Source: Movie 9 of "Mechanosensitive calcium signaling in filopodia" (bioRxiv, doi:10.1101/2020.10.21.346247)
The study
The authors use optical tweezers to pull on single filopodia of cultured cells while imaging calcium, and use drugs and cell lines to test which channels matter.

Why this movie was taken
It is one of the drug-treatment recordings. The cell is a HEK-293 Piezo 1 knockout cell in medium containing 10 µM amlodipine besylate, an inhibitor of voltage-gated L-type calcium channels, added 30 min before the experiment. A concanavalin A-coated microbead held in the optical trap is attached to the tip of a filopodium; the stage carrying the cell is moved away from the trap (about 5 nm/s in the general method). Filopodia were induced with mApple-myosin X (red), which usually clusters at filopodia tips. Green is the calcium sensor GCaMP6f, brighter when calcium rises. Left panel: bright field, green and red combined; right panel: green only. Recorded at 2 frames per second; printed clock 0 to 184 s. The file has fewer frames (124) than that rate implies. No scale bar is given.

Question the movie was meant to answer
How does the calcium sensor signal along the pulled filopodium behave over time in the presence of the drug?

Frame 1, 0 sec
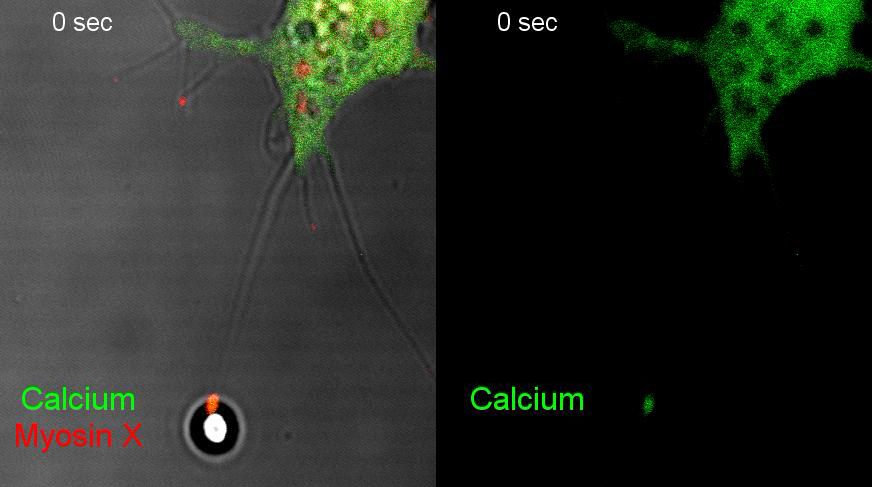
This HEK-293 cell extends filopodia, thin membrane tubes around bundled actin filaments, and myosin X walks along those bundles and gathers at their tips. Concanavalin A on the trapped bead binds surface glycoproteins, so moving the cell away loads the tip, the membrane and, if they are coupled, the actin core and its adhesions. In other cells, stretched membrane can admit calcium through Piezo1, and depolarisation can open L-type channels. Here Piezo1 is absent and amlodipine should suppress the L-type route, so the pull tests whether calcium still rises along the shaft, through other channels or internal stores.

At the start, the filopodium already spans from a tapered corner of the cell to the bead, where myosin X forms a large cluster. GCaMP6f gives moderate signal through the cell body, interrupted by dark, probably vacuolar, compartments. The attached shaft shows no detectable signal, as expected for a tube holding so little cytoplasm at low calcium. The tip does carry a GCaMP6f-channel spot on the myosin X cluster; locally raised calcium, sensor pooled in a swollen tip, or mApple bleed-through could each explain it. Unattached filopodia have smaller myosin X tips without an obvious matching spot. This single frame gives the baseline and cannot show whether force has begun to act.

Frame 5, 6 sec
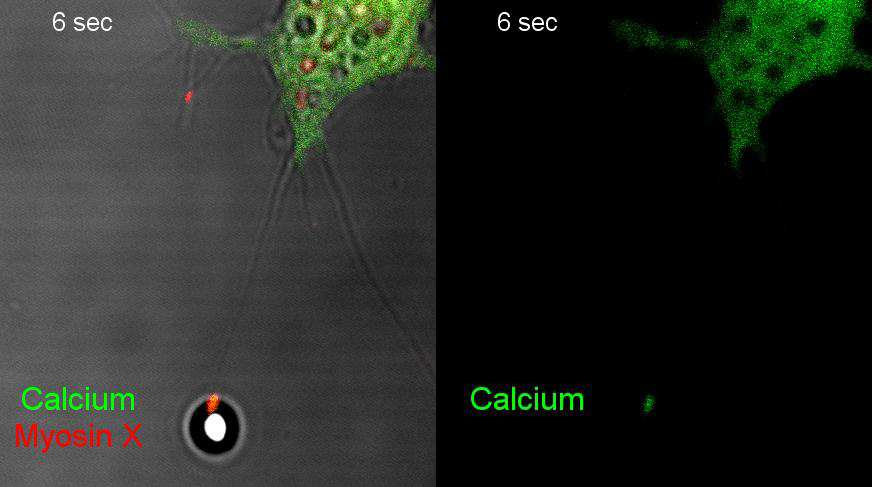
The loaded filopodium gives no detectable calcium response in these first seconds. Its shaft stays dark in the GCaMP6f channel, and the tip keeps its spot on the myosin X cluster with no brightening and no spread toward the cell. This is weak evidence about the drug: at about 5 nm/s the stage would have moved only some 30 nm, so any added tension may still be small.

GCaMP6f signal in the cell body is slightly lower by 6 s. Calcium could be falling toward rest, but bleaching or a focus change would do the same, and the bright-field contrast of the vacuoles changes too.

One unattached filopodium is moving: its myosin X tip shifts steadily sideways and slightly toward the cell, probably because the free shaft is swinging or bending. Two fainter myosin X tips fade from view, more likely by leaving the focal plane than by losing their motor.

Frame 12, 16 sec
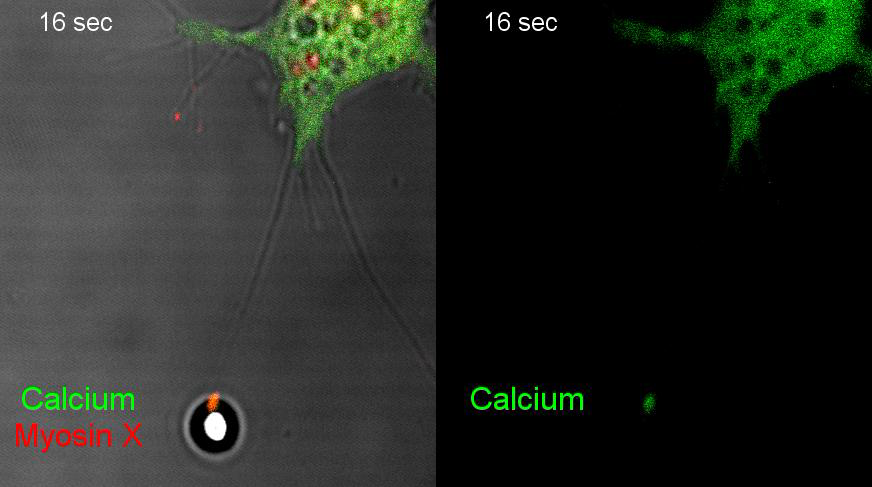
The attached filopodium still shows no clear calcium response. GCaMP6f signal at its tip stays compact and steady on the myosin X cluster, and no signal spreads along the shaft. The few faint specks at the shaft bases near the cell corner are close to noise. At the stated speed the stage would have moved only about 80 nm by now, so the silence could reflect low added tension as much as blocked channels. The tip cluster remains at the bead, so the connection is holding.

GCaMP6f signal in the cell body does not keep falling, which weakens the idea that its earlier dip began a steady decline. The vacuoles shift and show more sharply in the tapering corner, which looks narrower; local cytoplasmic movement or a change in focus could explain this.

Among the free filopodia, myosin X tips dim by 12 s, then two are visible by 16 s, one bright. This supports shafts swinging through the focal plane over loss of the motor.

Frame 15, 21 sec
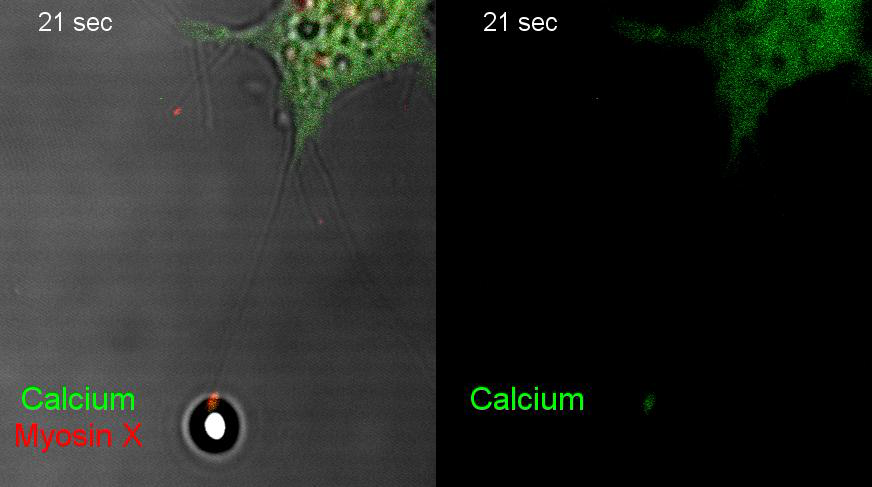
The pulled filopodium still shows no calcium rise. Its shaft stays dark in the GCaMP6f channel, while the tip spot and the whole cell body dim together, mostly after 18 s. A real fall toward resting calcium is possible, but a shift in focal plane explains more. Over the same seconds the vacuoles darken, the long shafts turn from thick outlines to faint lines, and myosin X appears at the end of a short free filopodium as another tip fades. Myosin X at the tip loses about as large a fraction of its signal as GCaMP6f does, and the trapped bead's own image changes in the same frames, so the tip has shared in the focus change. Neither bleaching nor a fall in calcium would alter the bead.

The attached shaft can now be followed as a straight line to the bead, with myosin X still there. The link is intact, and the shaft is probably under some tension, though straightness does not measure force.

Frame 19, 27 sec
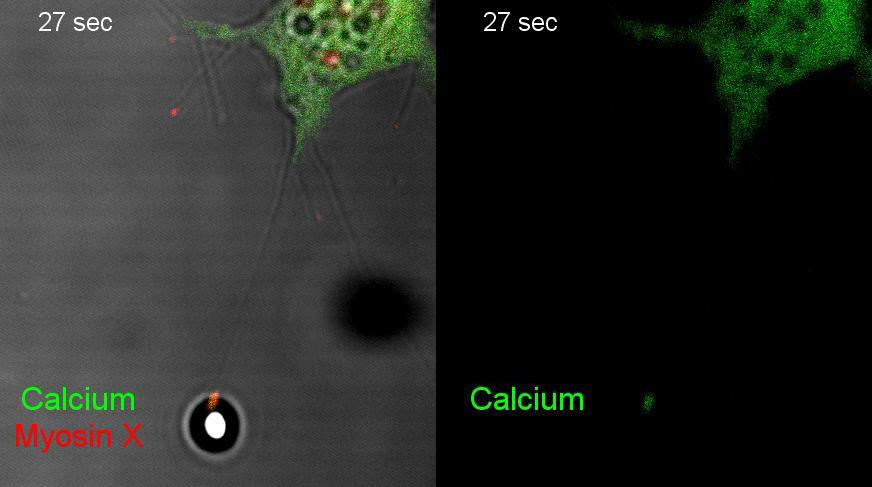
The pulled filopodium still shows no calcium rise, although load is probably building on it. The trapped bead has been drawn toward the cell by about as much as the coverslip has travelled (nominally 135 nm), so the filopodium is transmitting the stage movement to the trap with little lengthening of its own. The displacement is still small, so weak stimulus and blocked channels cannot yet be told apart. The shaft stays dark in the GCaMP6f channel, the tip spot holds its size and roughly its brightness, and the cell body changes little. The dimming seen before 21 s has therefore levelled off, which fits a step in focus better than steady bleaching, although calcium settling at a lower level is still possible.

The unattached filopodia remain mobile. One free shaft beside the cell's side projection swings steadily toward the cell body, probably by pivoting at its base, and another myosin X tip comes into view nearby at 27 s.

An out-of-focus body, probably a loose bead, now overlies a free shaft; if it reached the trap it could disturb the pull.

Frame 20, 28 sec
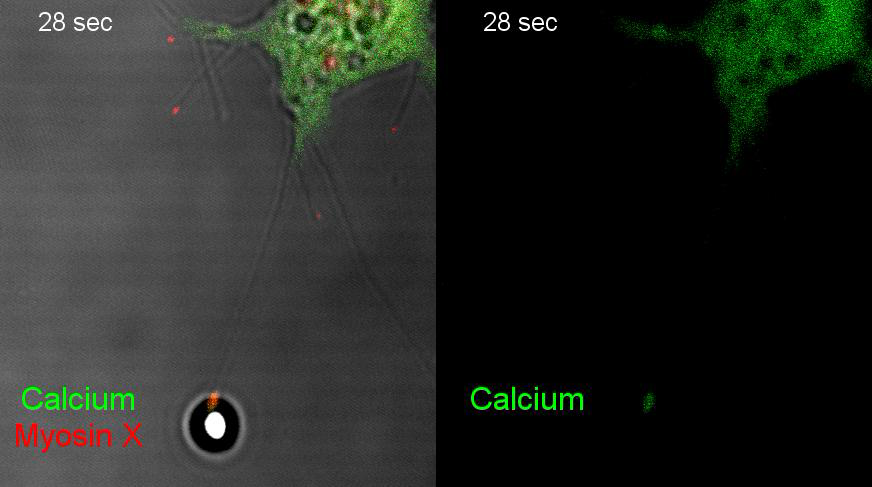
The pulled filopodium still shows no calcium rise. Its shaft stays dark in the GCaMP6f channel, with only isolated specks near its base that are no stronger than noise, and the tip keeps its compact spot on the myosin X cluster. About one second has passed, so little tension would have been added.

The loose body has left the field without visibly disturbing the pull: the trapped bead holds its place and the attached shaft still runs straight to it. The free filopodium it overlay is unbroken and follows the same course, so the body was probably drifting above or below it and did not stick. A mechanical knock to the attached filopodium therefore looks unlikely, and there is no calcium response suggesting one.

Myosin X persists at the free tips. Two beside the side projection look somewhat brighter, which fits small movements through focus better than new motor arriving within a second.

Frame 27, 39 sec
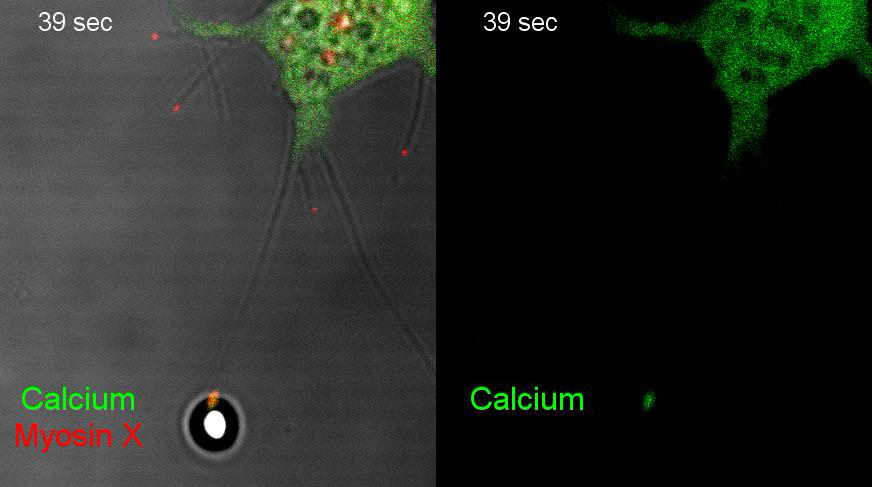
The pulled filopodium still shows no calcium rise of its own. By 36 to 39 s, faint GCaMP6f specks trace the shaft bases just beyond the cell corner, but they line the unattached shaft as well as the pulled one, and the middle of the pulled shaft stays dark. A response to the pull should favour the loaded filopodium.

The cell body, its tapered corner and the tip spot also brighten modestly. A small cell-wide calcium rise is possible, but refocusing explains more: the shafts regain thick outlines and myosin X spots among the vacuoles become brighter, reversing the changes before 21 s. This strengthens the focus explanation for that earlier dimming.

Myosin X stays at the bead, so the link holds through a nominal 195 nm of stage travel. One free tip beside the side projection moves outward until about 36 s, by shaft swinging or extension; another across the cell jumps outward around 37 s, too abruptly for ordinary actin growth.

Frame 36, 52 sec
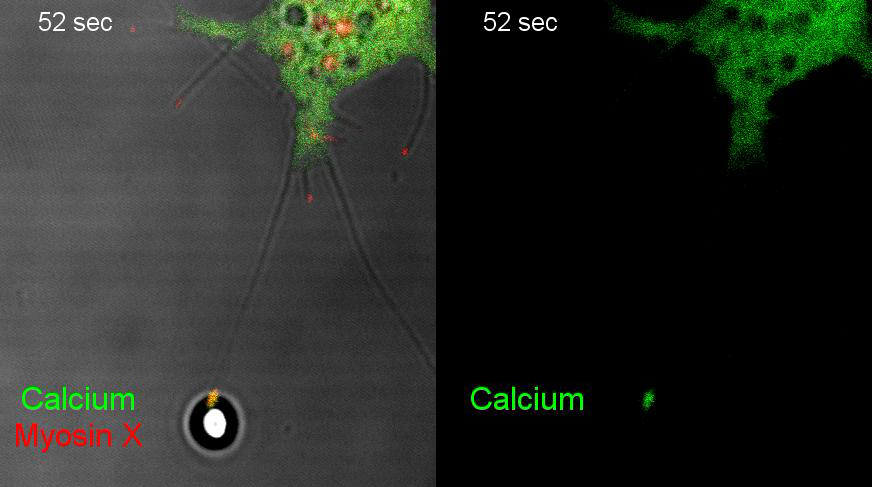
The tip of the pulled filopodium begins to gain GCaMP6f signal while its shaft stays dark. The tip spot is about 40% brighter at 52 s than at 39 s, much of it in the last two seconds, while myosin X in the same spot stays level and the cell body brightens by only about a tenth. Focus or bleed-through would be expected to change myosin X too, so a small local calcium rise is plausible, although a tilting cluster could still change the balance. The faint specks at the shaft bases fade by 52 s, on the unattached shaft too, so they were not the start of a response travelling from the cell.

The bead now lags the coverslip, having followed about three-quarters of its travel (nominal 260 nm). The link is probably under rising load and has begun to lengthen or give.

Between the long shafts, a short free filopodium's myosin X tip moves toward the cell by more than the stage does. This suggests retraction, perhaps by rearward actin flow outpacing tip assembly, although tilting could contribute. Beside the side projection, another tip moves outward after 45 s and dims. Myosin X spots and short side filopodia appear at the tapered corner by 51 to 52 s, probably through refocusing.

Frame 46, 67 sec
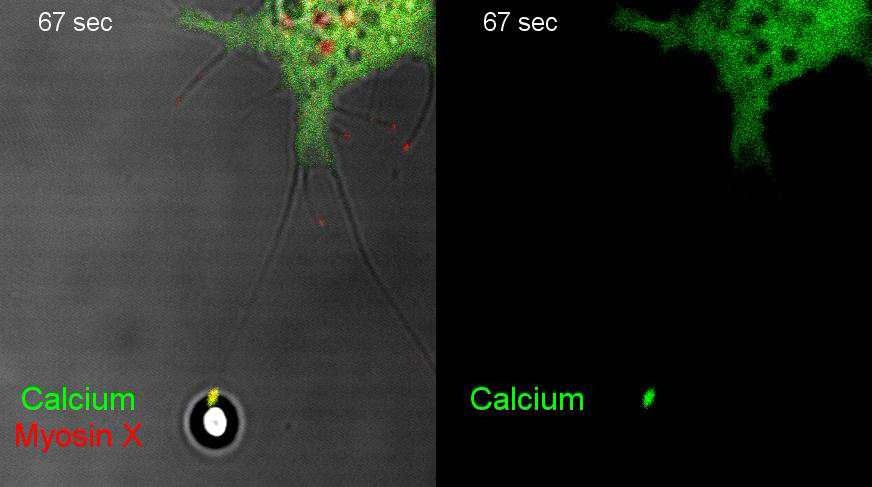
The tip of the pulled filopodium now gives a sharp GCaMP6f increase, while its shaft remains dark. After its first small gain, the spot climbs to about 56 to 61 s, eases by 64 to 65 s, then is about half as bright again at 67 s. GCaMP6f now outweighs myosin X there, and myosin X itself has hardly changed since 52 s, so bleed-through cannot account for the rise. The brightening far exceeds any change in the cell body, so it could be a local calcium rise, perhaps through another channel type. However, the cluster could also have tilted, and one frame does not establish a lasting rise. Faint specks return at the bases of both long shafts, again without favouring the loaded one. The link holds at a nominal 335 nm of stage travel, and the bead is still being drawn toward the cell.

The short free filopodium between the long shafts reverses its earlier retreat: its myosin X tip moves steadily outward, probably because tip actin assembly now outpaces rearward flow, though swinging or tilting could contribute. Beside the tapered corner, side filopodia become visible farther out with myosin X spots, by extension or by entering focus.

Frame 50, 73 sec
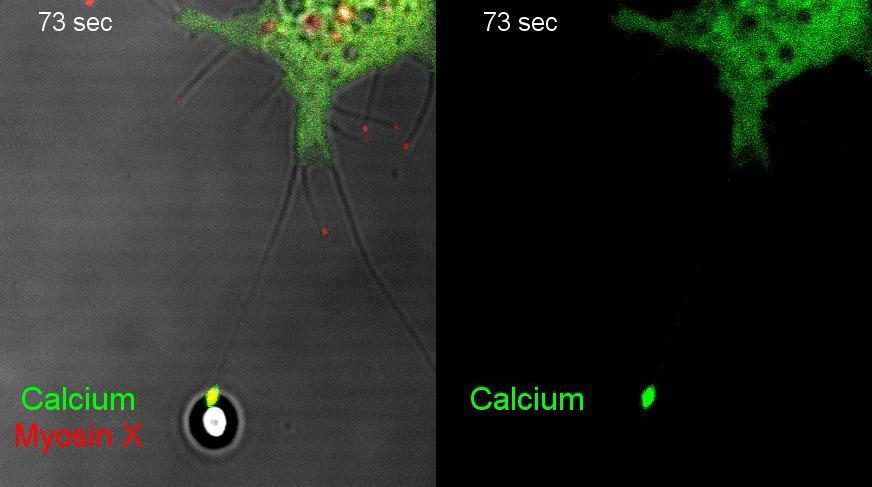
The pulled filopodium now shows a sustained GCaMP6f increase at its tip and the first faint signal along its shaft. The tip spot more than doubles between 65 and 70 s and stays bright to 73 s, so the rise at 67 s was not a single-frame flicker. Along the shaft, the part next to the tip shows signal first, from about 70 s, and by 73 s a broken trace reaches mid-shaft while the part near the cell stays dark. The unattached shaft shows nothing comparable. This favours a local calcium rise under load that begins at the tip, despite Piezo1 loss and amlodipine. Other channels or incomplete L-type block could admit calcium. The order fits calcium spreading or channels opening from the tip inward, but the trace is barely above background.

Focus is a weaker explanation, because the cell body hardly brightens over these frames, although the attached shaft also sharpens in bright field. The link holds at a nominal 365 nm of stage travel.

The short free filopodium's myosin X tip continues outward, consistent with extension, while another tip appears beside the tapered corner, probably by entering focus.

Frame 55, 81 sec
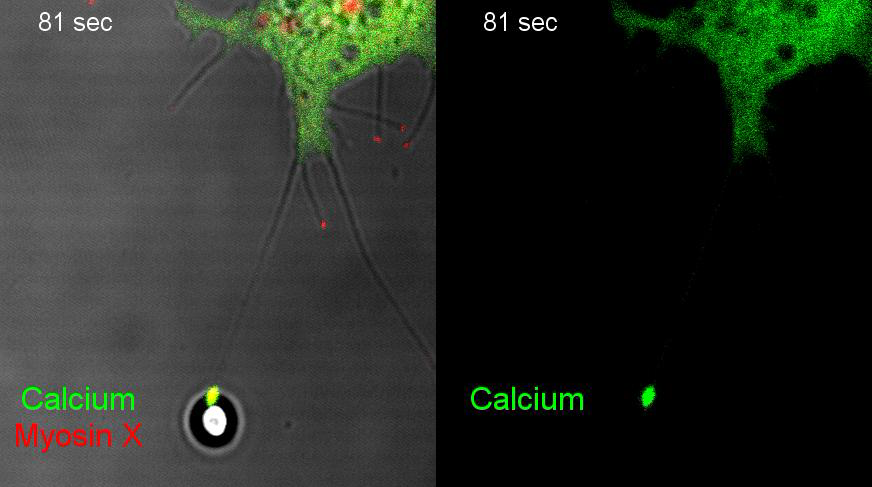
The pulled filopodium is holding its raised GCaMP6f signal instead of returning to baseline. The tip stays bright and about the same size, so the increase now looks like a plateau, consistent with continuing calcium entry or slow clearance from a small compartment; its core saturates the display, so further changes there could be hidden. Along the loaded shaft, the faint trace reaches the half near the cell by 74 to 76 s, about a second or more after it showed next to the tip. It then varies from frame to frame: at 79 s most of it has faded except near the tip, and by 81 s it runs from the cell corner through much of the shaft. The long unattached shaft shows only specks near its base. This supports a response favouring the loaded filopodium, though the signal is close to background and no sharp front can be followed.

The cell corner moves slightly away from the bead while the tip stays attached, as expected if the pull is stretching the link (nominal 405 nm). The short free filopodium's myosin X tip shifts with the corner, so its outward growth has probably paused. Beside the side projection, another tip moves outward, by extension or swinging.

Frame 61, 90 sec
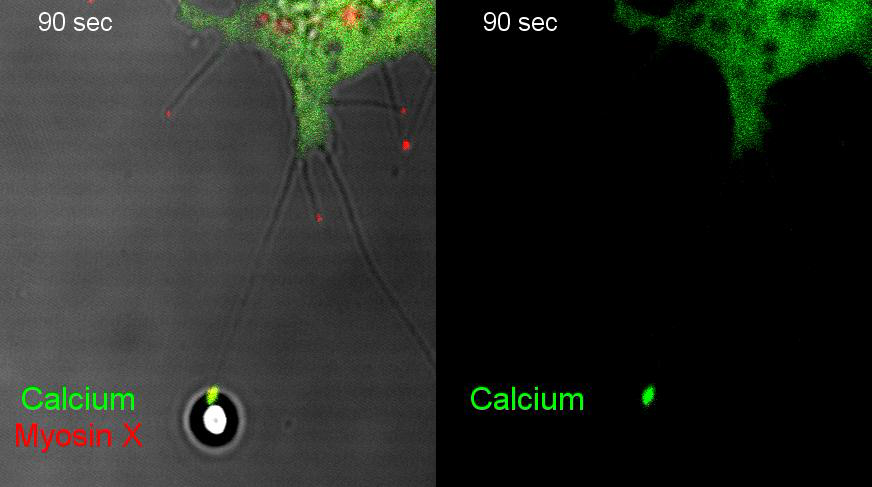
The loaded filopodium loses its faint shaft signal while its tip stays elevated. The GCaMP6f trace fades first in the half near the cell, by 84 s, lasts longest next to the tip, to about 87 s, and is down to noise by 90 s. The shaft therefore cleared from the cell side while the raised tip may still have been feeding its near end, although the trace was so faint that a small shift in focus could also hide it. The tip's spot dims by about a fifth between 87 and 90 s. Myosin X in the same spot falls by a larger fraction in those frames and the cell body dips slightly, so refocusing or tilting explains this better than falling calcium. The link holds at a nominal 450 nm of stage travel.

Among the free filopodia beside the tapered corner, one swings steadily sideways until its myosin X tip meets a neighbour's by 85 s, and the two remain as one brighter spot. They may have stuck together or merely overlap. The short filopodium's tip retreats slightly along with the corner, while the tip beside the side projection moves outward.

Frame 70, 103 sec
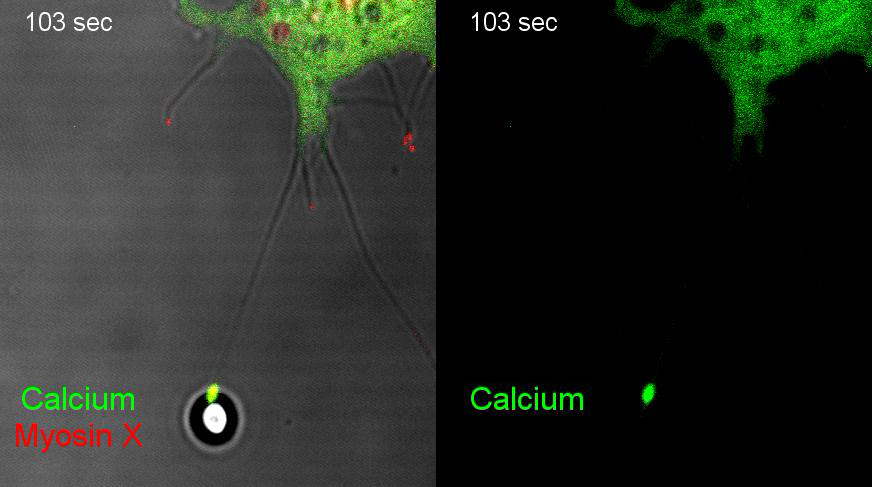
The loaded filopodium keeps its raised GCaMP6f signal at the tip, now for more than 30 s, so the tip increase has behaved as a plateau. The spot stays at its slightly lower level until about 100 s, then recovers most of the loss by 103 s, and myosin X there changes little, so there is no progressive decline. A very faint trace also returns, but only in the part of the shaft next to the tip; the half near the cell stays dark. That repeats the arrangement seen when the first trace appeared, with signal strongest beside the raised tip. The cell body brightens only slightly, and sensor signal reaches the bases of both long shafts, so refocusing could add to this but would not by itself pick out the tip end. The link holds at a nominal 515 nm.

Beside the tapered corner, the bright myosin X spot elongates by 99 s and resolves into several spots by 102 s. This favours overlapping tips over a stable fusion, although a cluster could be breaking up. The short filopodium's tip steadily retreats and swings toward the loaded shaft, while the side projection's tip moves outward after 99 s.

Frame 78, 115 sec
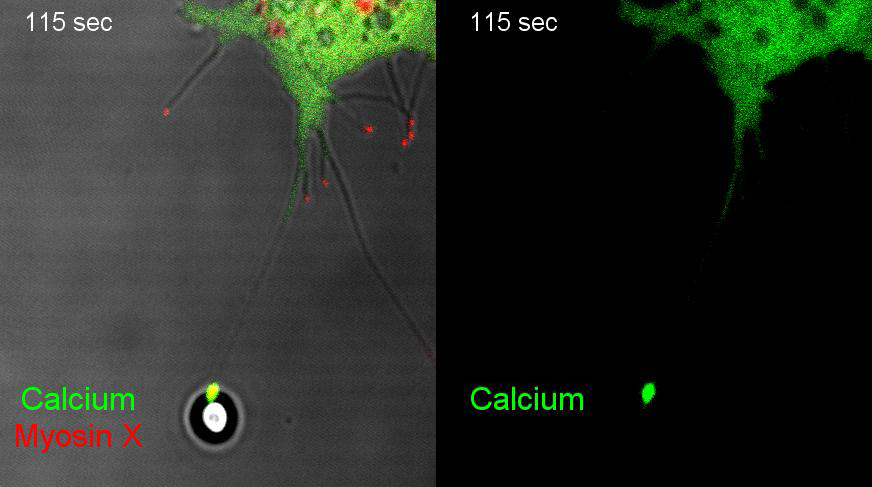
The loaded filopodium gives its clearest shaft signal so far, a brief rise that starts along the whole shaft and ends on the cell side. A weak GCaMP6f trace stays next to the tip to 107 s, then the whole shaft lights at 109 s. Over the next 3 s the part near the cell brightens to a peak at 112 s while the distal half fades, and by 115 s the streak is already weakening. The tip plateau changes little, and the long free shaft shows only a short basal signal, so the response favours the loaded filopodium. Calcium may enter through channels other than Piezo1, or despite incomplete L-type block. Sensor-rich cytoplasm moving into the base from the narrowing corner could also brighten the cell side, without explaining the earlier distal signal.

The shaft is still straight when the signal starts and peaks. Its base then swings sideways from about 113 s toward the neighbouring short filopodium, leaving a bend, so the bend did not start the signal but may alter how tension is shared. The link holds (nominal 575 nm).

A second short filopodium's myosin X tip appears by 108 s and swings away from its neighbour.

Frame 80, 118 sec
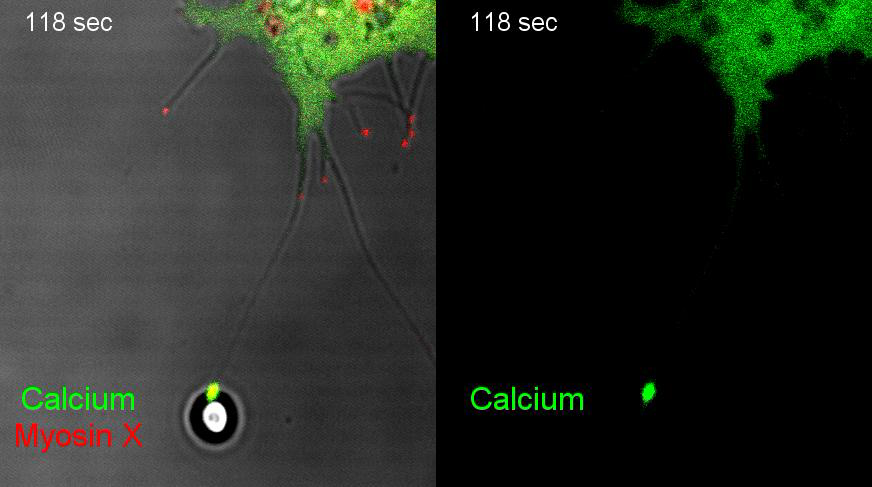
The loaded filopodium loses most of its shaft signal within about 3 s, while its tip stays on the plateau. The GCaMP6f streak in the half nearest the cell weakens by 117 s, and by 118 s only a basal signal and sparse specks farther out remain. The signal fades in place, with no visible front moving toward the tip or the cell. Calcium could have been pumped out or diffused into the cell body; bleaching alone would not explain so quick and local a loss. The cell body is no dimmer and the neighbouring free shaft looks much as before, so a general focus change is a weaker explanation, although the base is moving and could shift in height.

That base continues to swing sideways until it meets the neighbouring short filopodium. By 118 s the two run together as one shaft, with the short one's myosin X tip sitting on its edge. Lateral joining of filopodia would bend the loaded shaft in this way, though simple overlap looks the same. A pulled shaft joined to a neighbour could share its load with it. The link to the bead remains (nominal 590 nm).

